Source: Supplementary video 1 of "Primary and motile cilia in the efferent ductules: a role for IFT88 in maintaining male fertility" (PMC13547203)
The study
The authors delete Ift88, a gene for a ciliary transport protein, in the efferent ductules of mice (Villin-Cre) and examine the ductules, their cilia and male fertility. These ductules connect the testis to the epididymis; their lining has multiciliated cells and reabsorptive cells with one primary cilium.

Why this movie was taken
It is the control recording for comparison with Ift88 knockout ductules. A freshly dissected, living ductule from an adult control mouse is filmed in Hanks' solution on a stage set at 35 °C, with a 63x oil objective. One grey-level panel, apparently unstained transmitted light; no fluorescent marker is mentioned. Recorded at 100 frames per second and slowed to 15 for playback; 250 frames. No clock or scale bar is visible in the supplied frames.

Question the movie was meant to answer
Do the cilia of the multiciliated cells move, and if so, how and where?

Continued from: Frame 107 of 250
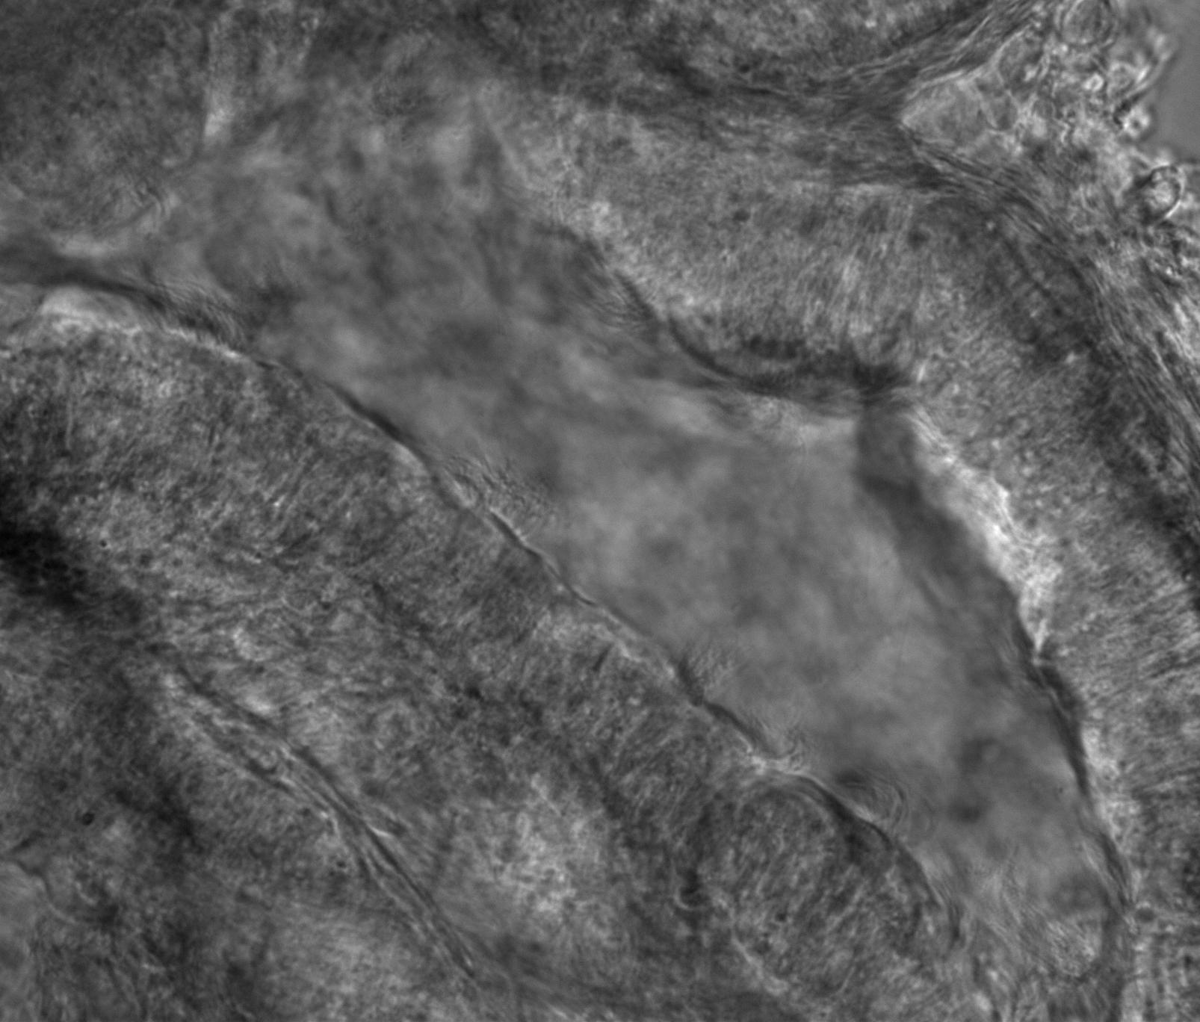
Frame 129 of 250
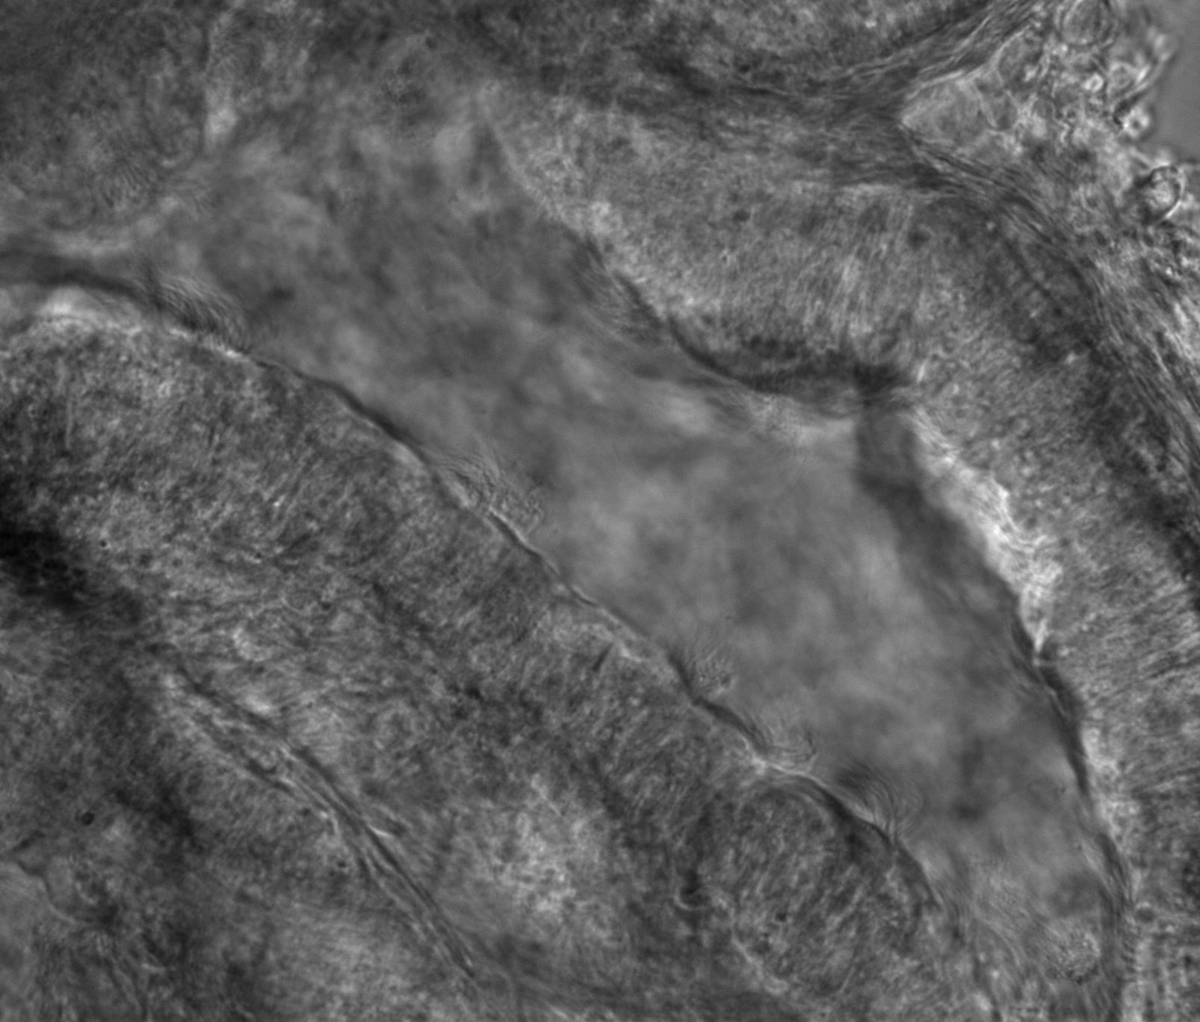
The multiciliated cell beside the bulging fold completes just one full cycle in about 210 ms. Its cilia start curled and low, rise into a fan by 40 ms, curl toward the fold end by 70–110 ms, rise again, and only then return to a curl that matches the start. The two sweeps inside the cycle differ, so the true repeat is about 5 per second.

That this pattern returns so faithfully suggests ATP supply and dynein control are holding up after dissection. The tuft on the fold goes through more than two beats meanwhile, at about 12 per second, so its phase relative to this neighbour keeps changing, as it must when rates differ. The splayed tuft still changes less, and repeats about every 90 ms.

The epithelium stays still. One mid-lumen particle advances toward the fold end for the first 80 ms and is then lost. The dark speck above the splayed tuft, by contrast, bobs close to the cilia tips with little net progress, so fluid near the tufts is being shaken rather than swept along.

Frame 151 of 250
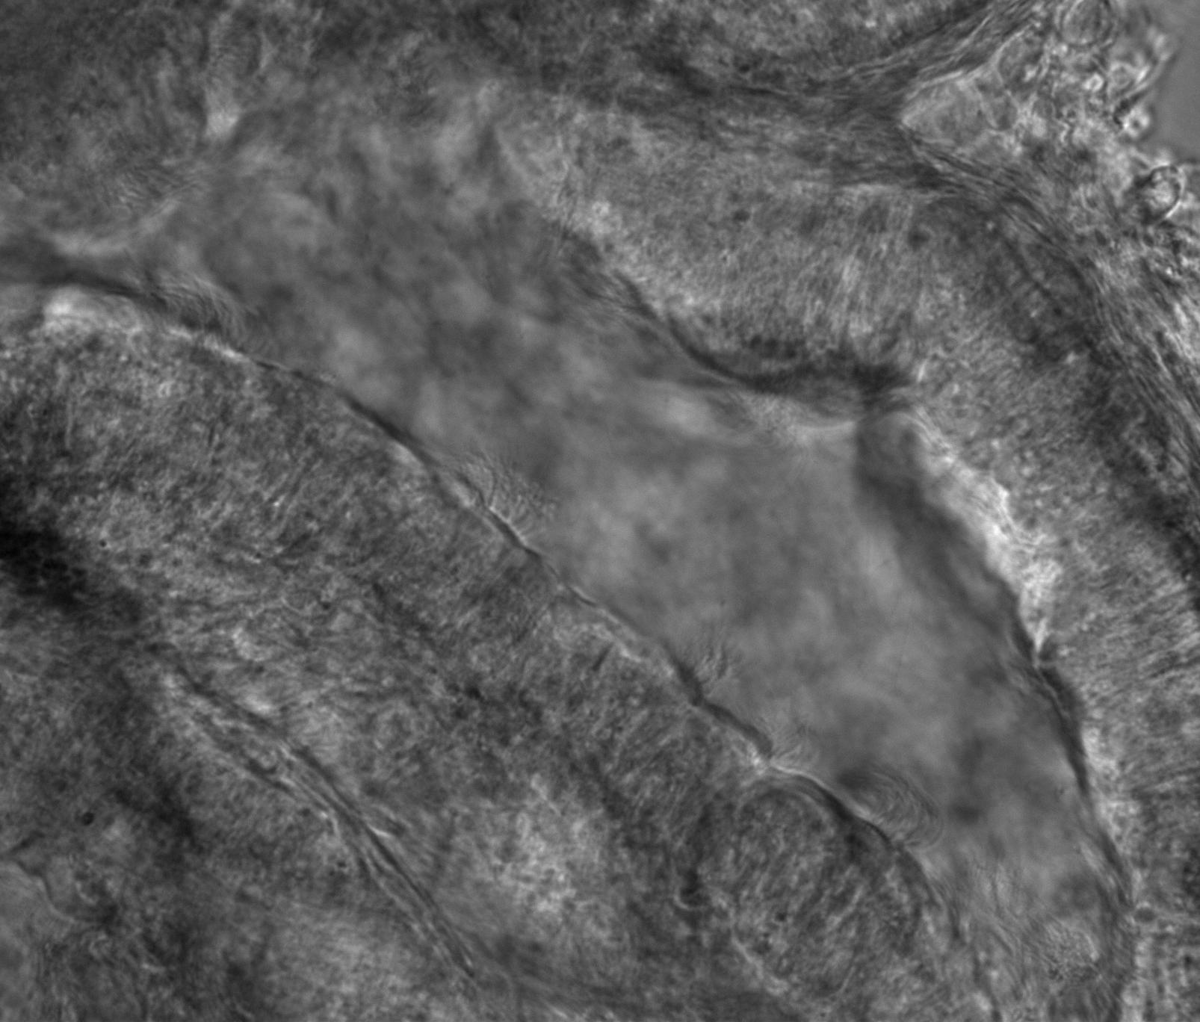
The multiciliated cells keep beating for another 220 ms, each to its own timing. Beside the bulging fold, the cilia start low and bowed toward the fold, curl by about 70 ms, rise into a tall fan by 140 ms, then bow low again at 200 ms in nearly the starting shape. That is one cycle of about 5 per second, with an intermediate curl that differs from the others.

The tuft on the fold fans its nested arcs outward and draws them in again about every 80 ms, or 12 beats per second. The pairing between these two cells therefore shifts continuously, which points to separate dynein-driven rhythms and coupling too weak to lock them.

The splayed tuft again changes little, perhaps because its beat plane tilts toward the viewer. The epithelium stays still. The dark speck above that tuft moves slowly away from the fold end and slightly away from the wall, opposite to the earlier mid-lumen drift. Fluid close to the cilia may therefore be turning back on itself rather than following one current.

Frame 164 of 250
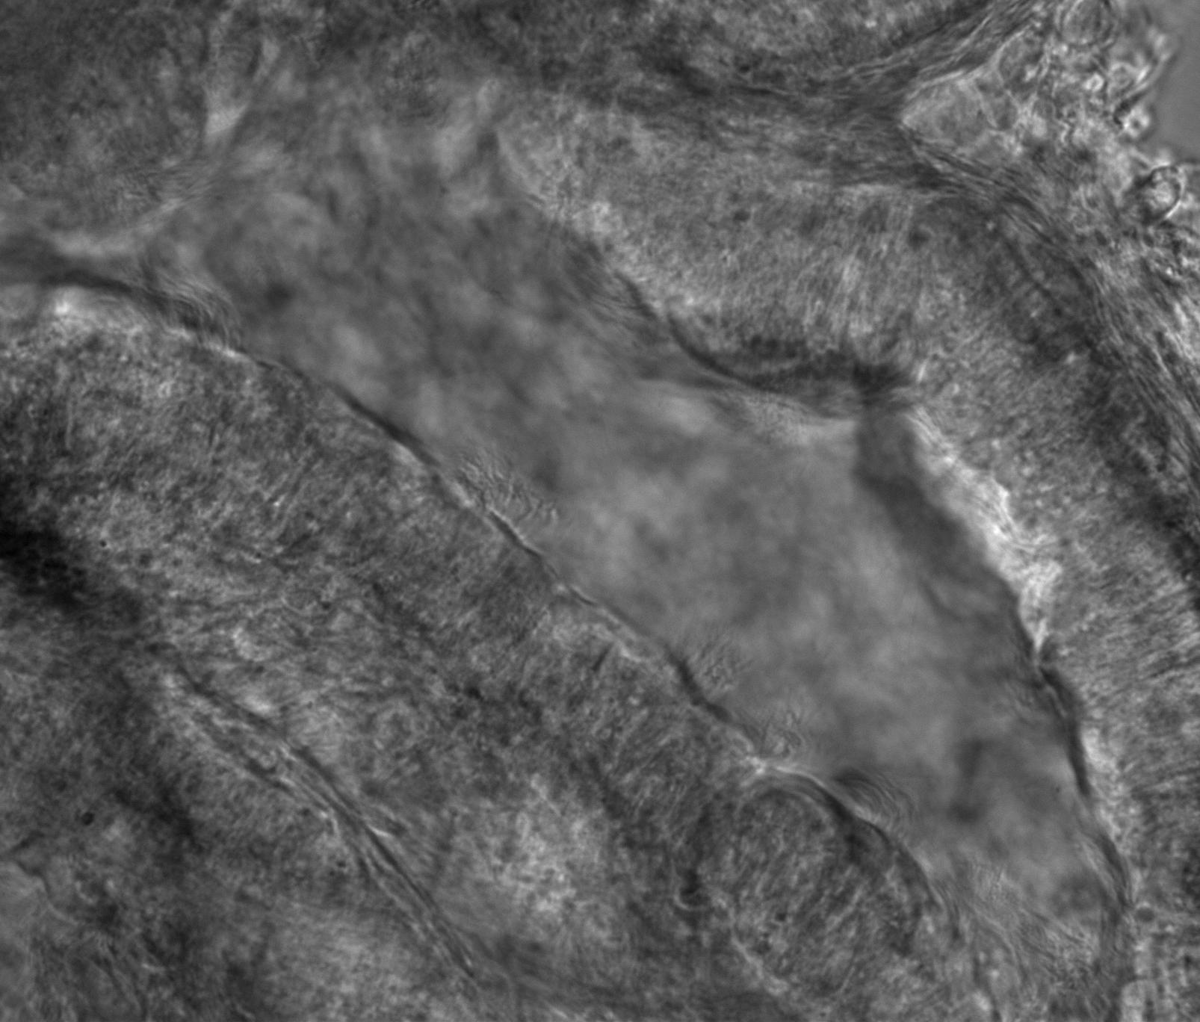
The multiciliated cell beside the bulging fold makes about two-thirds of a cycle in 130 ms. Its cilia form nested arcs by 30–40 ms, sink low by about 60–90 ms, then spread and curl once more. The second curl differs from the first, so this is again the alternation of unlike sweeps within one 200 ms cycle, not a rhythm near 11 per second.

The splayed tuft does repeat about every 90 ms, and the tuft on the fold every 80 ms. On the opposite wall, tufts also differ: some return in about 70–80 ms, others nearer 100, 130 or 180 ms. Multiciliated cells across this ductule therefore beat at rates spread from about 5 to 14 per second, presumably because each cell sets its own dynein-driven rhythm and local load.

The epithelium stays still. The dark speck above the splayed tuft keeps drifting away from the fold end, a short distance. No mid-lumen particle is sharp enough in this interval to follow.

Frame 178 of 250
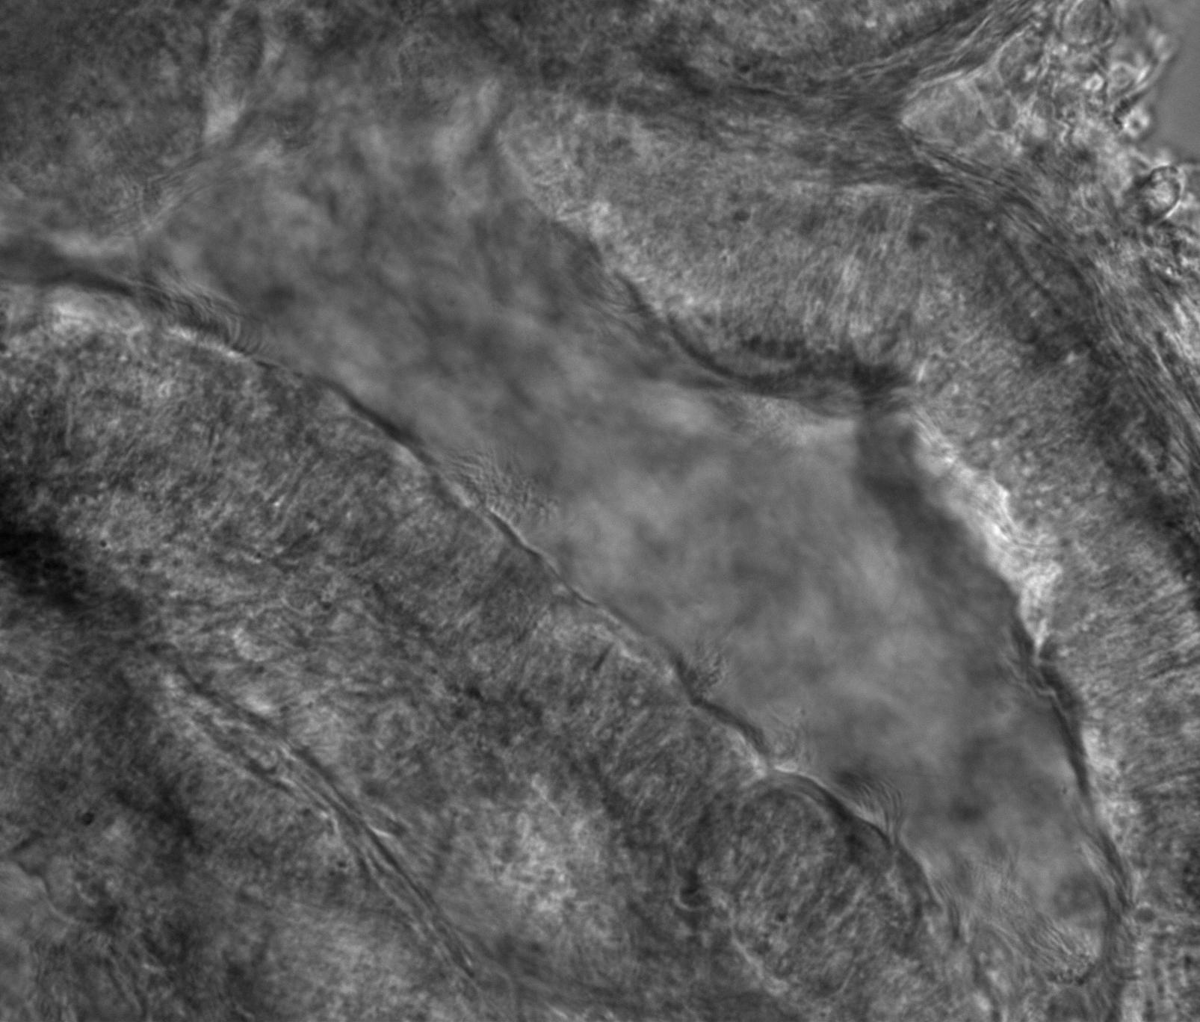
The multiciliated cell beside the fold now makes a clearer, larger sweep. Its cilia start curled, bow further toward the fold end and lie low by 50 ms, reopen into a fan over about 20–30 ms, leave the fold side almost empty, then begin curling again by about 130 ms. The starting posture has not come back within this interval, which fits a full cycle near 200 ms rather than 100.

The clearing of the fold side is quicker than the curl toward it. Unequal phases are expected when dyneins act on different sets of doublets in the power and recovery strokes. If the quick phase is the power stroke, this cell would push fluid away from the fold end, but speed alone cannot assign it.

The splayed tuft repeats its lean over about 90 ms and the fold tuft its nested arcs over about 80 ms, so both run about twice as fast. The opposite wall's fringe still shifts. The epithelium stays still, and the speck above the splayed tuft edges farther away from the fold end, still close to the cilia.

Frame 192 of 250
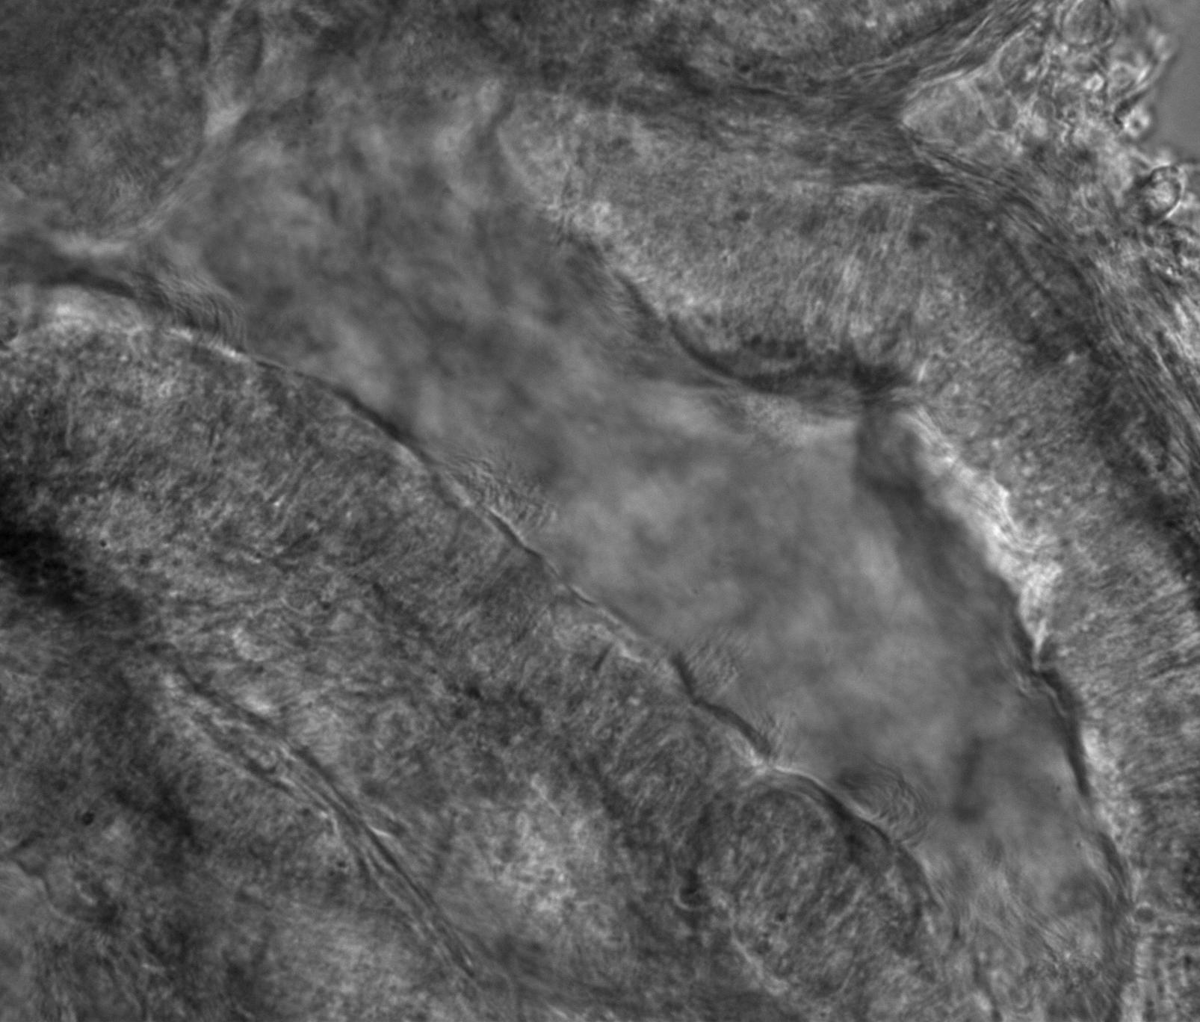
The multiciliated cells show clearly unequal rates side by side. On the bulging fold, extended nested arcs come back after about 80 ms, and drawn-in arcs likewise, giving about 12 beats per second. The splayed tuft returns a little more slowly, after about 90 ms. Beside the fold, the cilia curl progressively toward the fold end for about 100 ms, lie low, and in the last 20–30 ms swing upright, leaving the fold side empty again. That clearing came about 190 ms earlier as well, so this cell completes only about five cycles per second.

The fold tuft's outward and inward movements take similar times, 30–40 ms each, so the lopsided stroke belongs to the slow cell and is not a rule for all. Whether cilium length, basal-body arrangement or dynein regulation makes the difference is open. The opposite wall's fringe also keeps moving.

The epithelium stays still. The dark speck above the splayed tuft turns away from the wall, toward mid-lumen, as if following a small curved path of stirred fluid.

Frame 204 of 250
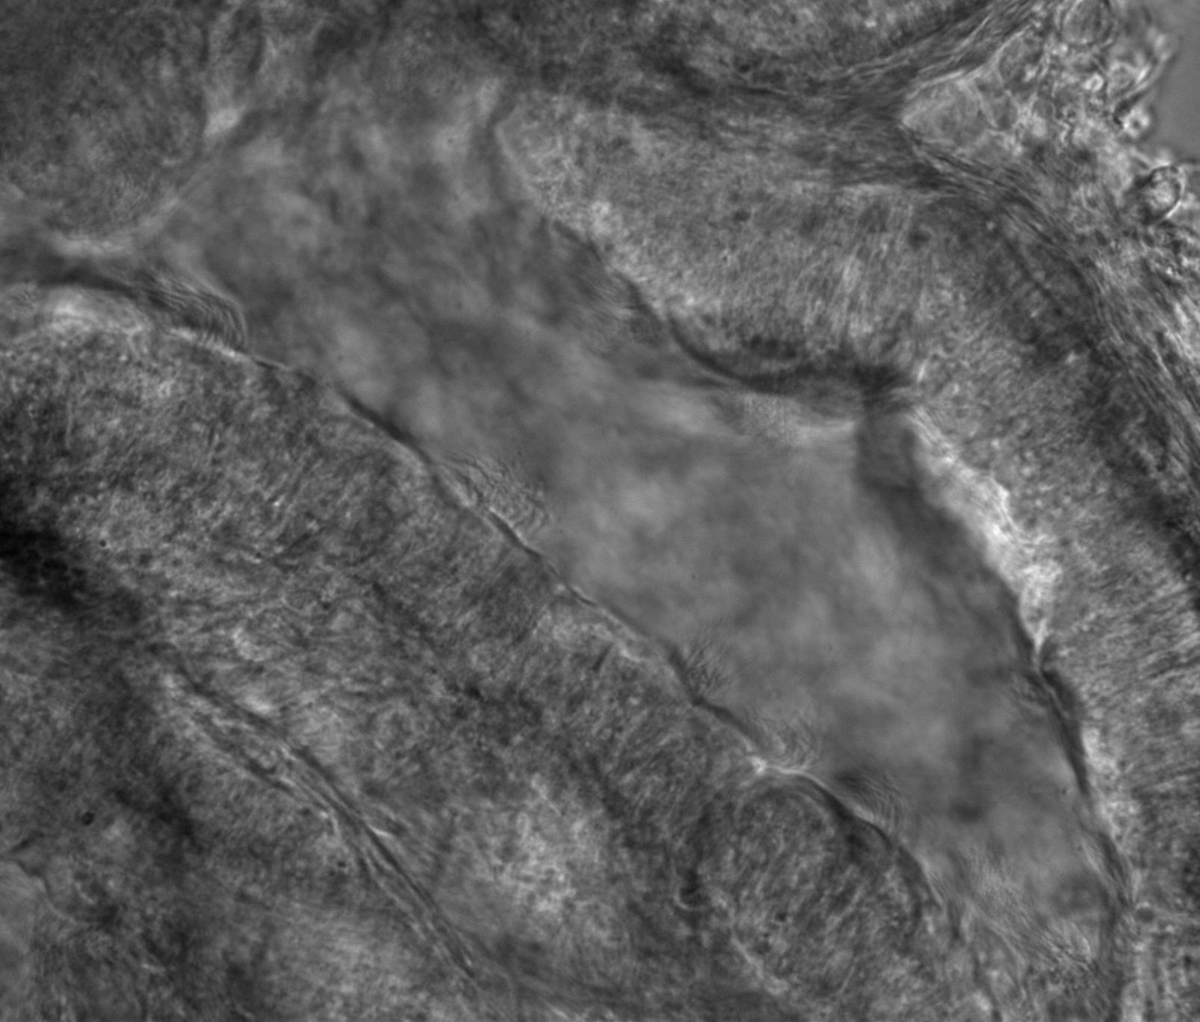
The multiciliated cell beside the bulging fold spends these 120 ms on the slow part of its cycle. Its cilia stand upright, lean away from the fold for the first 30–50 ms, leaving the fold side almost bare, then fill that side again and curl progressively toward the fold end. No quick rise falls inside the interval. The slow curl, set against the rapid clearing just before, supports a repeatable asymmetry, presumably from dyneins acting in turn on different doublets. Which part pushes more fluid remains unknown.

The splayed tuft completes a beat in about 90 ms, or 11 per second, while the fold tuft repeats in about 80 ms. The slow cell therefore covers little more than half a cycle in the time its neighbours exceed one. Unequal rates, more than unequal phases, separate these tufts.

The epithelium stays still. The dark speck above the splayed tuft continues away from the wall, neither advancing with the earlier mid-lumen drift nor returning, so local flow by the cilia differs from the flow farther out.

